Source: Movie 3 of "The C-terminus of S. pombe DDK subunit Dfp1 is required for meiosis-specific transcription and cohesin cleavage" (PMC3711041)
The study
The authors ask what the C-terminus of Dfp1, the regulatory subunit of the DDK kinase, does in meiosis of Schizosaccharomyces pombe. They compare dfp1-r35 (C-terminal truncation) with wild type, rec12Δ (lacks the nuclease for programmed meiotic DNA breaks), rec8Δ (lacks meiotic cohesin) and double mutants.

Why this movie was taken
It is one of six time-lapses, one per genotype, following one chromosome through meiosis and spore formation; this one is probably rec12Δ. h- and h+ cells were mated and filmed on an agarose pad at 25°C. Only one chromosome I homologue carries a lacO array, near its centromere at lys1; LacI-GFP binding marks it as a spot (yellow). Single panel: deconvolved, projected GFP merged with transmitted light (grey). 55 frames, about 8 min apart by the printed clock, from about 0:40 to 7:52 (h:min). Scale bar 10 µm.

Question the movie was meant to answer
How is the tagged chromosome distributed during meiosis, and what spores form in this genotype?

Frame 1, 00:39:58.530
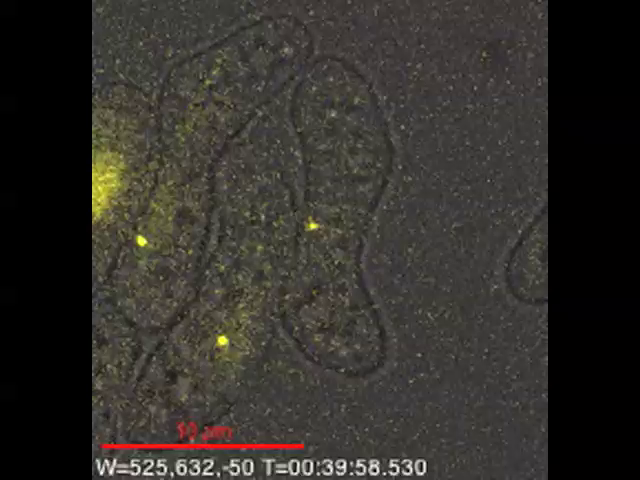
Two haploid fission yeast cells of opposite mating type fuse into a zygote, their nuclei merge, and the diploid nucleus normally sweeps back and forth along the cell in horsetail movement while homologues pair and recombine. Crossovers, with Rec8 cohesin along the arms, link homologues so that they separate at meiosis I. Rec8 kept at centromeres holds sisters together until meiosis II, and four spores then form in the ascus.

Here LacI-GFP marks the centromere region of only one chromosome I homologue. In wild type its two sister copies travel together at meiosis I and part at meiosis II, ending in two of the four spores. The order of the supplementary movies, with the last LacI-GFP file directly followed by the first Rec8-GFP file, makes this most likely Movie 2, dfp1-r35, rather than rec12Δ. In budding yeast, the equivalent kinase, DDK, is needed for Rec8 cleavage (PMC2994640), so sisters might fail to part if the Dfp1 C-terminus serves the same step.

The cells have already mated: the central zygote, about 16 µm long, still shows the waist where its parents joined, and a curved neighbour looks like another zygote. The central zygote carries one focus near its waist, and two other foci lie in neighbouring cells. A single focus fits a stage before sister separation, with sisters either cohered or not yet replicated. No spore walls are visible, and one frame cannot show whether horsetail movement is under way.

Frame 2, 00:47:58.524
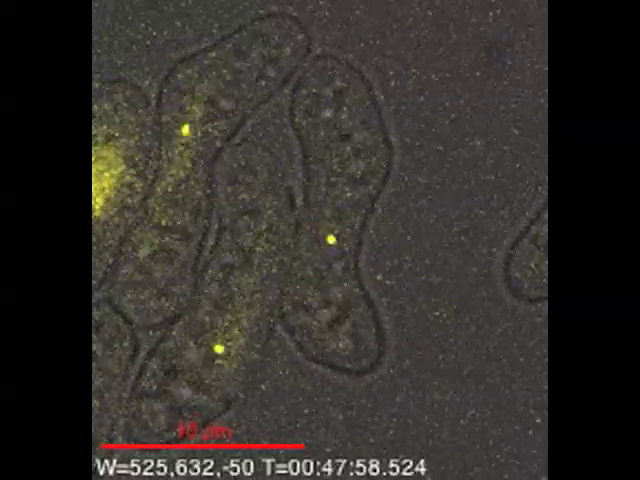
The curved neighbouring zygote is probably in horsetail stage: its tagged centromere has moved about 6 µm along the cell, from one arm towards the other, in 8 minutes, while the cell outline barely changed. Diffusion inside a still nucleus could not carry a locus that far, so the whole nucleus has probably been hauled. In other fission yeast work, cortical dynein pulls on microtubules from the spindle pole body, where the telomeres are clustered, and centromeres trail behind.

In the central zygote the focus moved only about 1 µm and stays near the waist, now compact rather than ragged. Because a sweep can reverse between frames, this small shift neither shows nor excludes horsetail movement; the earlier raggedness may be motion during acquisition. The third focus moved about 0.5 µm. Each tagged chromosome still appears as one focus, so no sister separation is resolved and neither division is evident.

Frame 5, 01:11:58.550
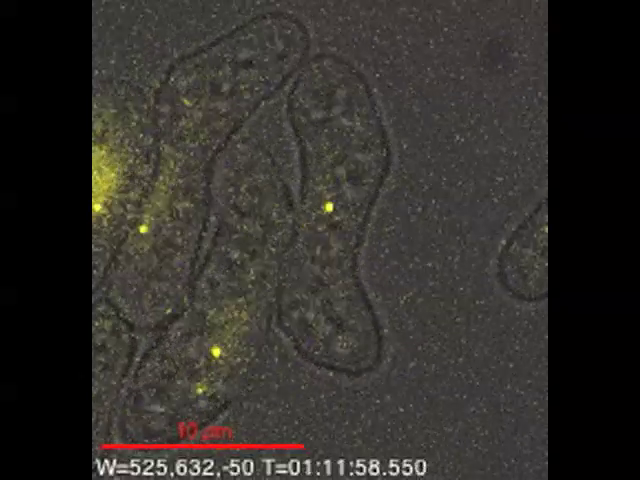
The curved zygote is almost certainly still in horsetail movement. Its tagged centromere stays in one arm for about 16 minutes, then travels roughly 6 µm back the way it came in the last 8. A faint haze, probably unbound LacI-GFP filling the nucleus, is drawn out along the cell axis, and the focus lies at one end of it. The haze extends from the focus first one way, then the other, as expected if the pull on the nucleus reverses and drags the centromere behind; frames 8 minutes apart cannot show the leading end.

The central zygote's focus creeps about 1.6 µm into one arm, with no long sweep caught. It remains single, so sister centromeres are still unresolved.

In the third cell a fainter spot, about 2 µm from the main focus, shows up intermittently. It might be a separated sister, but its weakness and inconsistency make that unproven. No spindle-driven division or spore formation is evident.

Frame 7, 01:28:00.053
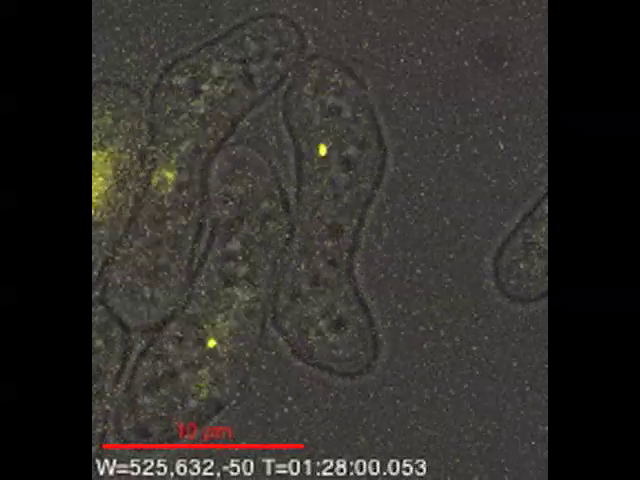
The central zygote now shows its first long displacement: the tagged centromere hardly moves for 8 minutes, then travels about 3 µm away from the waist, deeper into the same arm, in the next 8. Nuclear hauling in horsetail movement is the likeliest cause, although a single one-way step cannot show oscillation. The focus turns oblong, first across the cell and then along it. This could be motion during acquisition or sister centromeres slightly apart, but no two spots are resolved.

In the curved zygote, the centromere moves about 2 µm and dims, and its drawn-out haze gives way to a compact patch without a sharp focus. The nucleus may be pausing or rounding up as horsetail movement ends, but a locus out of focus would look similar.

In the third cell, the main focus barely moves while the fainter spot fades to a diffuse patch, weakening the separated-sister reading. No opposed pair of foci or spore wall marks a division yet.

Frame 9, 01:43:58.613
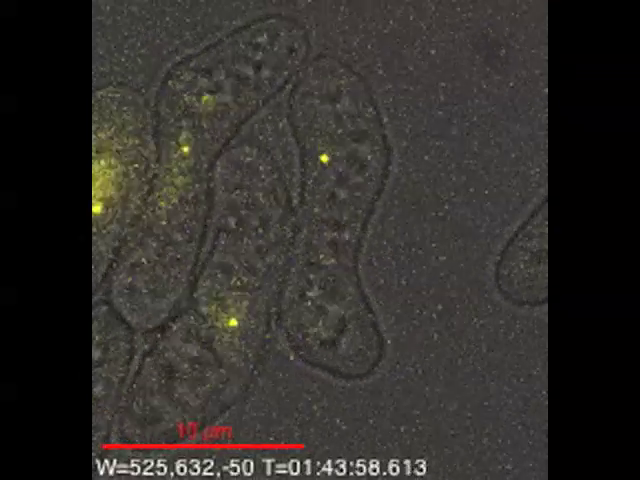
The curved zygote has not finished horsetail movement, so my earlier suggestion that its nucleus was rounding up now looks wrong. Its tagged centromere sharpens again but hardly moves in the first 8 minutes, then travels roughly 1.3 µm in the next 8. The nuclear haze stretches out behind it again, and a faint patch lies about 2.7 µm ahead. A nucleus drawn out along the cell, with the centromere partway along, would look like this. The start of meiosis I cannot be excluded, but no two separate nuclei are resolved.

The central zygote's centromere scarcely moves relative to the cell, so the previous long step led to a pause or to the end of horsetail movement. Its focus is compact again, weakening the separated-sister reading.

In the third cell, the centromere shifts about 1.5 µm and then 1.1 µm, and the fainter second spot is gone. A rounder haze, probably the nucleus, lies beside the focus, first on one side and then on the other, suggesting nuclear rotation or movement rather than sister separation. No division or spore wall is visible.

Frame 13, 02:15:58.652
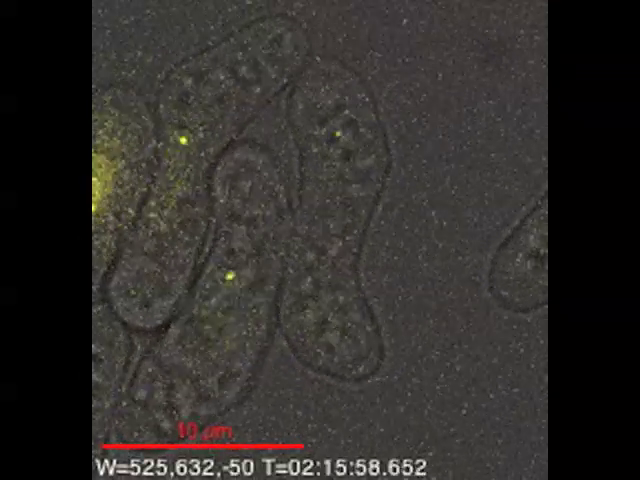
The central zygote now gives its first evidence of reversing movement, so its earlier stillness looks more like a pause than the end of horsetail movement. Its tagged centromere holds position for 8 minutes, then blurs into a patch. A weak spot next appears about 2.7 µm nearer the waist, and after another 8 minutes a spot lies about 3.7 µm back into the arm. Repeated hauling of the nucleus is likeliest, but the dim signal makes this track less certain than a bright focus would.

The third cell also oscillates: its centromere moves about 1.5 µm, returns most of the way, then advances again by about 2 µm in total, with the nuclear haze now trailing behind. In the curved zygote the centromere stays within about 1 µm, while the haze flips from one side to the other and remains there. The nucleus has probably been pulled past its centromere and then moved little.

Each cell shows a single focus at most, with no separated sisters, division or spore wall, so prophase probably continues.

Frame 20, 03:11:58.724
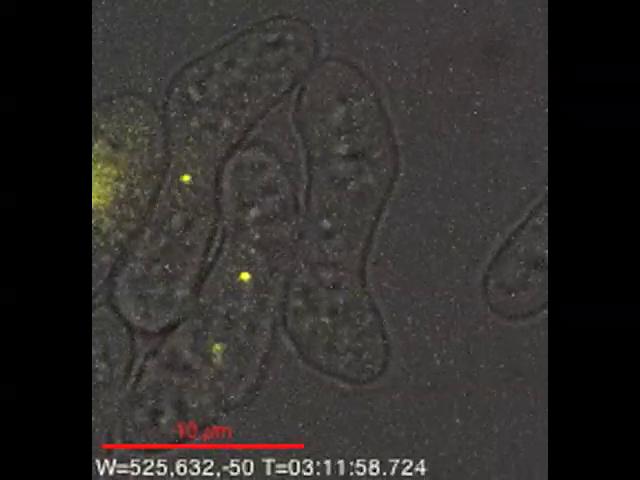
The third cell has probably gone through anaphase I between 02:24 and 02:32. A GFP patch without a sharp focus, barely detectable at 02:24 and clear by 02:32, lies about 6.5 µm from the tagged centromere, in the cell's other arm, and persists at about three times the signal of the cytoplasm elsewhere. The likeliest reading is a second nucleus holding unbound LacI-GFP but no array, while both tagged sisters went to the other pole. The brighter focus resolves at 02:47 into two touching spots, about 0.4 µm apart, then reads as one again: the sister centromeres probably parted briefly but stayed associated, as cohesin kept at the centromere would allow. The gap then narrows to about 4 µm, fitting nuclei drifting back after the spindle disassembles; autofluorescence cannot be excluded, and untagged homologues are invisible.

The central zygote is still moving its nucleus: the tagged centromere travels about 4.4 µm to the waist by 02:40, turns back about 1.4 µm by 02:48, then dims and is gone by 03:04. In the curved zygote it blurs, then returns sharp and creeps towards mid-cell as the haze thins, so horsetail movement is probably ending there. No spore walls are visible.

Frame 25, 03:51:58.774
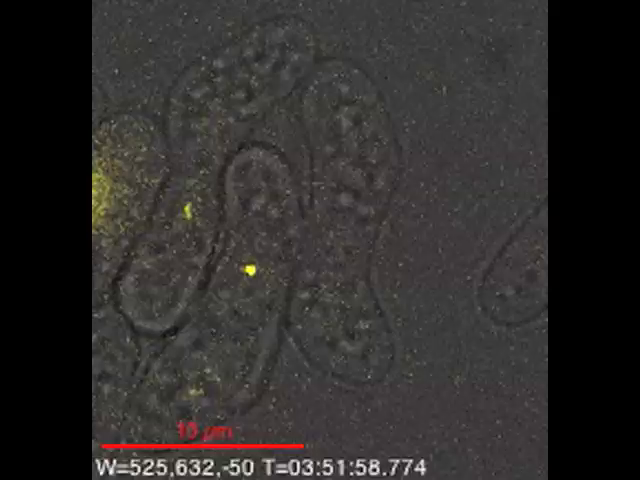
The curved zygote has probably left horsetail movement and may be at or near metaphase I. Its tagged centromere travels about 2.5 µm toward mid-cell by 03:36, backs up roughly 1.3 µm and then nearly stops. From 03:28 the focus dims and becomes double or drawn out, mostly along the cell, and stays so for four frames, which suggests sister centromeres slightly parted, perhaps under spindle tension. In other fission yeast work, sister centromeres split transiently in metaphase I whether or not crossovers form, though more often without them (PMC8061696), so this splitting does not identify the genotype. Blur or chromatin stretching could look similar, and no poleward separation is visible.

In the third cell, both tagged sisters probably remain in one nucleus: the focus stays within about 0.4 µm of its place, while a weaker spot 1.6 µm away appears only at 03:20, too briefly to establish sister separation. The distant patch moves back out to about 6 µm and thins, so the nuclei did not keep drawing together. It still shines two to three times brighter than the cytoplasm of the opposite arm, so a second, untagged nucleus remains the best reading.

The central zygote still has no traceable focus, and no spore walls are visible.

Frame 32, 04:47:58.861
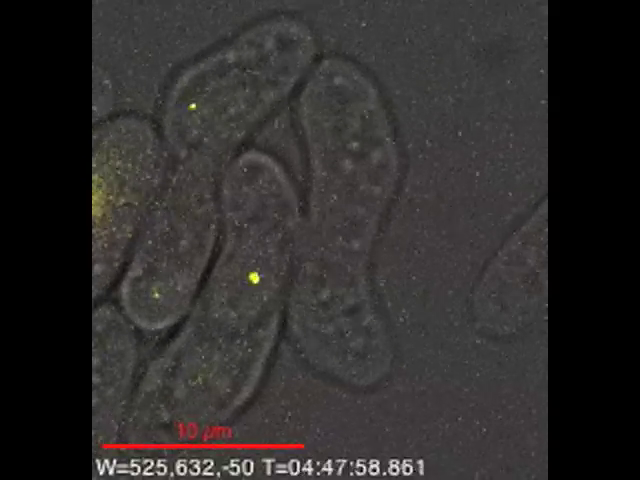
The curved zygote has probably gone through anaphase, with its sister centromeres pulled to opposite ends of the cell. Its focus is compact at 03:59, double at 04:08, dim near mid-cell at 04:15 and gone from view at 04:23. By 04:31 a weak focus sits in each arm, already about 9.6 µm apart, and they hold near 9.5 µm at 04:47, so the journey itself fell between frames. This supports my earlier suggestion of sisters under spindle tension.

No earlier division was seen in this cell, and the separation spans most of the zygote, so this is probably meiosis I dividing equationally rather than meiosis II. In other fission yeast work, shugoshin normally makes such sister separation very rare, even when sisters attach to opposite poles (PMC8061696). Centromeric cohesion has therefore probably given way, or was never fully built; which of these, the movie cannot tell.

In the third cell the sisters remain one focus, moving under 0.5 µm overall, and the distant patch stays 5 to 6.5 µm away, so two nuclei probably persist. More than two hours after the likely meiosis I, the sisters have not parted. Meiosis II is probably delayed or failing, as expected if centromeric Rec8 is not removed. The central zygote still lacks a traceable focus, and no spore walls are visible.

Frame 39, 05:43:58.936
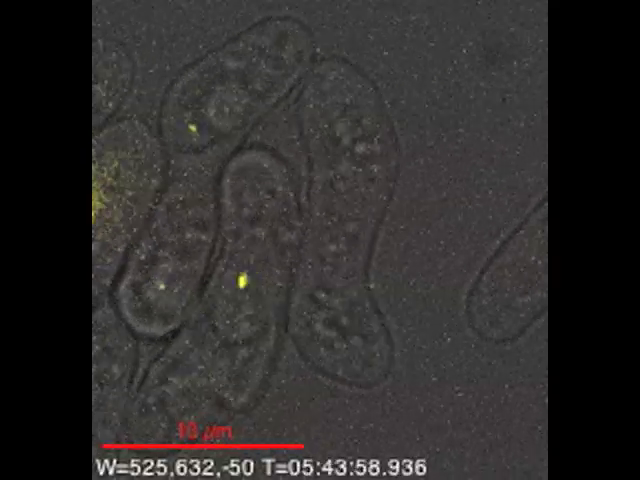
The third cell is probably starting to package two nuclei. A faint oval contour surrounds the tagged focus by 05:03 and is clearer at 05:11–05:20, and a second oval, about 3 µm across, encloses the distant GFP patch by 05:11. A spore boundary forming around that patch strengthens its reading as the second, untagged nucleus from meiosis I. Both contours fade from 05:28 as the focal plane changes, so their loss then is not biological.

Inside the first oval, the focus lengthens, resolves into two spots about 0.5 µm apart at 05:28, then merges again. The sister centromeres are probably separate copies moving within one nucleus, either still loosely cohered or simply close together; no spindle-driven separation is evident, although spore boundaries are forming.

In the curved zygote, each arm keeps a single tagged centromere, as expected if the sisters have segregated into separate nuclei. The foci draw in from about 9.5 to 8 µm apart, mainly because the upper one shifts about 1.4 µm by 05:28 and then slows. That could be nuclei relaxing after anaphase or moving in meiosis II. If meiosis I parted the sisters, each nucleus holds one tagged chromatid, so a later division could not split the focus again. Arcs near both foci from 05:28 may be early spore boundaries. The central zygote still lacks a traceable focus.

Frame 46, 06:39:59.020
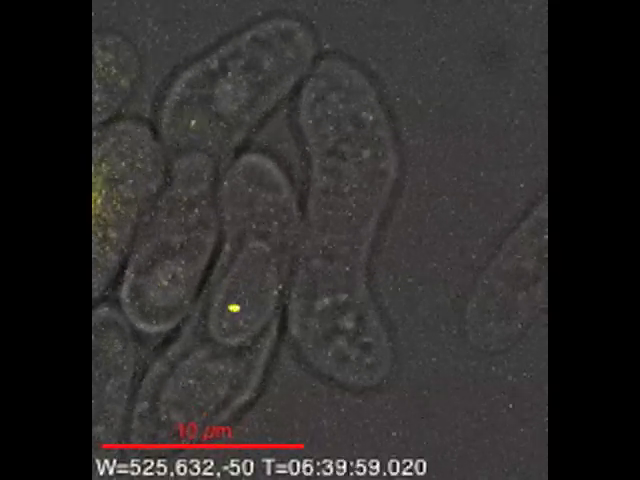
The third cell is now probably closing a spore around its tagged nucleus. The oval boundary returns around the focus at 05:52–06:00 and is a closed contour by 06:08, about 5 by 3 µm by 06:40. In other work, double-layered forespore membranes form during meiosis II and enclose the nuclei (PMC7712723). A second large oval lies alongside in the same ascus, where the untagged GFP patch had been, and carries no focus. The focus shifts about 1.3 µm after 06:00 within the forming spore and stays single. If the two spots at 05:28 were sister centromeres, both have probably entered one spore, through failed or skipped meiosis II segregation. Two large spores from one zygote would fit a single division.

In the curved zygote, a rounded body about 2 µm wide emerges at the bend, faintly from about 06:08 and clearly by 06:24, between larger compartments in the arms. These may be unequal spores, as uneven chromosome segregation could produce, though focus also changes here. The upper focus persists weakly; the lower is intermittent. The central zygote shows neither a focus nor clear spores.

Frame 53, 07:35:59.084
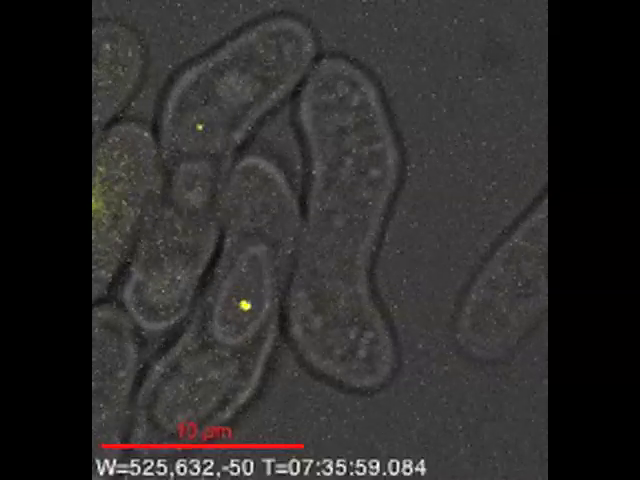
The third cell is probably maturing its tagged spore, perhaps by building wall between the two layers of forespore membrane: the contour becomes a crisp, closed oval, and the focus stays inside it. Cell edges sharpen in the spore-free central zygote too, so part of that crispness is better focus rather than new wall. The tagged centromere moves only about 0.6 µm overall, but its signal is alternately round, oblong and lobed, with a bent, nearly double shape at 07:28. Two sister copies jostling in one nucleus would look like this, although a single array changing shape could too. The large neighbouring spore still has no focus, so this ascus fits a meiosis in which both sisters stayed together and no later division parted them.

In the curved zygote, the small body at the bend gains a clear closed outline, keeping unequal spores possible. The upper compartment keeps a weak, intermittent focus; the lower shows mostly haze, so the fate of its centromere is uncertain.

The central zygote still shows neither focus nor spores, so it is probably delayed or arrested.

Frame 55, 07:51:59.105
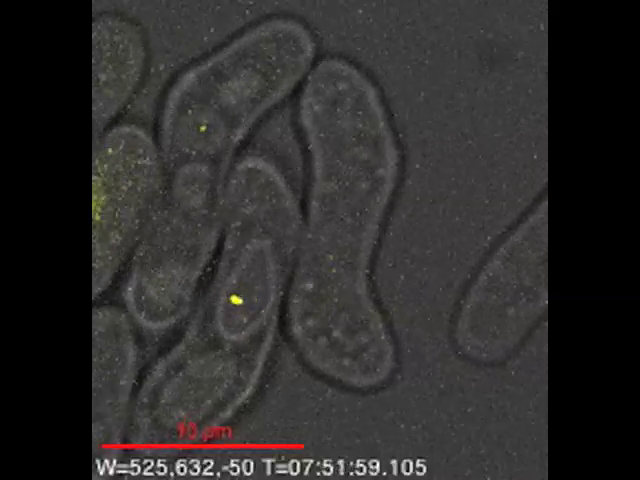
The two sporulating asci change little now, and no chromosome changes compartment. In the third cell, the tagged centromere moves about 0.4 µm per frame inside its closed spore and goes from lobed to compact to oblong. Such small, undirected steps look like a locus jostling within one nucleus rather than a spindle pulling sisters apart. The neighbouring spore still has no focus.

In the curved zygote, the body at the bend rounds up more clearly, and a faint circular contour about 2.5 µm wide surrounds the upper focus. That could be a small spore or the nucleus itself, so my reading of the whole upper arm as one spore compartment is less secure. The lower centromere is still not visible.

The movie ends with probable equational segregation in one zygote, both sisters probably in one of two large spores in another, and no spores in the central one. The two-spored ascus fits dfp1-r35, the likely genotype, if cohesin at the centromere was not cleaved. In budding yeast, Rec8 that cannot be phosphorylated blocks meiosis II even when meiosis I is freed by removing recombination breaks (PMC2994640). The equational division is harder to explain that way, and three cells cannot identify a genotype.

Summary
In fission yeast meiosis, dynein hauls the fused nucleus back and forth while homologues pair. Crossovers and Rec8 cohesin then guide two divisions, and forespore membranes package the products. LacI-GFP marks one homologue's centromere region. From 00:40 to about 02:48, that centromere travels along three cells at different times: up to 6 µm between frames in the curved zygote, in shorter steps in the others. These journeys suggest horsetail movement.

The cells then diverge. In the third cell, a second GFP patch without a focus appears about 6.5 µm from the tagged centromere at 02:24–02:32, probably the untagged nucleus from meiosis I. The sisters stay together as essentially one focus, despite brief doubling at 02:47 and 05:28. Spore boundaries appear around the focus and the patch at 05:03–05:20, and the tagged one is closed by 06:08. The curved zygote's centromere slows near mid-cell, looks double or drawn out at 03:28–03:52, and becomes two foci about 9.6 µm apart by 04:31, probably after anaphase parted the sisters. The central zygote loses its focus around 03:00 and shows no clear spores by 07:52.

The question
The movie answers this partly. In the third cell, both tagged sisters probably enter one of two large spores, leaving its neighbour untagged; others could lie out of focus. In the curved zygote, the sisters probably segregate to opposite arms (by 04:31), perhaps equationally at meiosis I. A small rounded body forms at the bend after about 06:08, suggesting uneven spores, but the lower centromere's final location is unclear. The central zygote forms no visible spores. No four-spored ascus is clear. The order of the supplementary movies makes this most likely dfp1-r35, not rec12Δ. A two-spored ascus with unseparated sisters fits a failure to cleave cohesin, for which budding yeast needs the equivalent kinase (PMC2994640). The untagged homologue is invisible, and other genotypes could look similar.

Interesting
1. The third cell may have completed only one division. Two large spores, each around one of two nuclei and with both sisters in one, would follow if homologues separated and meiosis II failed or was skipped. Confidence is moderate, because no spindle was seen. Label tubulin, histone and Rec8, then measure spore DNA content.

2. One zygote apparently kept sisters together while its neighbour parted them in what looks like its first division. Weak centromeric cohesion or mitosis-like attachment could explain the second; shugoshin normally makes it very rare (PMC8061696). An unseen earlier division remains possible. Film spindle poles with Rec8 and shugoshin. The small body at this zygote's bend may be a spore, an empty compartment or a vacuole; a forespore membrane marker would tell.

3. The central zygote may have arrested in meiosis. Its focus varied in brightness from 02:00 before vanishing, while the third cell's stayed bright, so bleaching alone is unlikely; movement out of focus or loss of LacI-GFP could explain it, and sporulation might come after 07:52. Confidence in arrest is low. Film longer with histone and spindle markers, and compare unilluminated siblings to test for light damage.

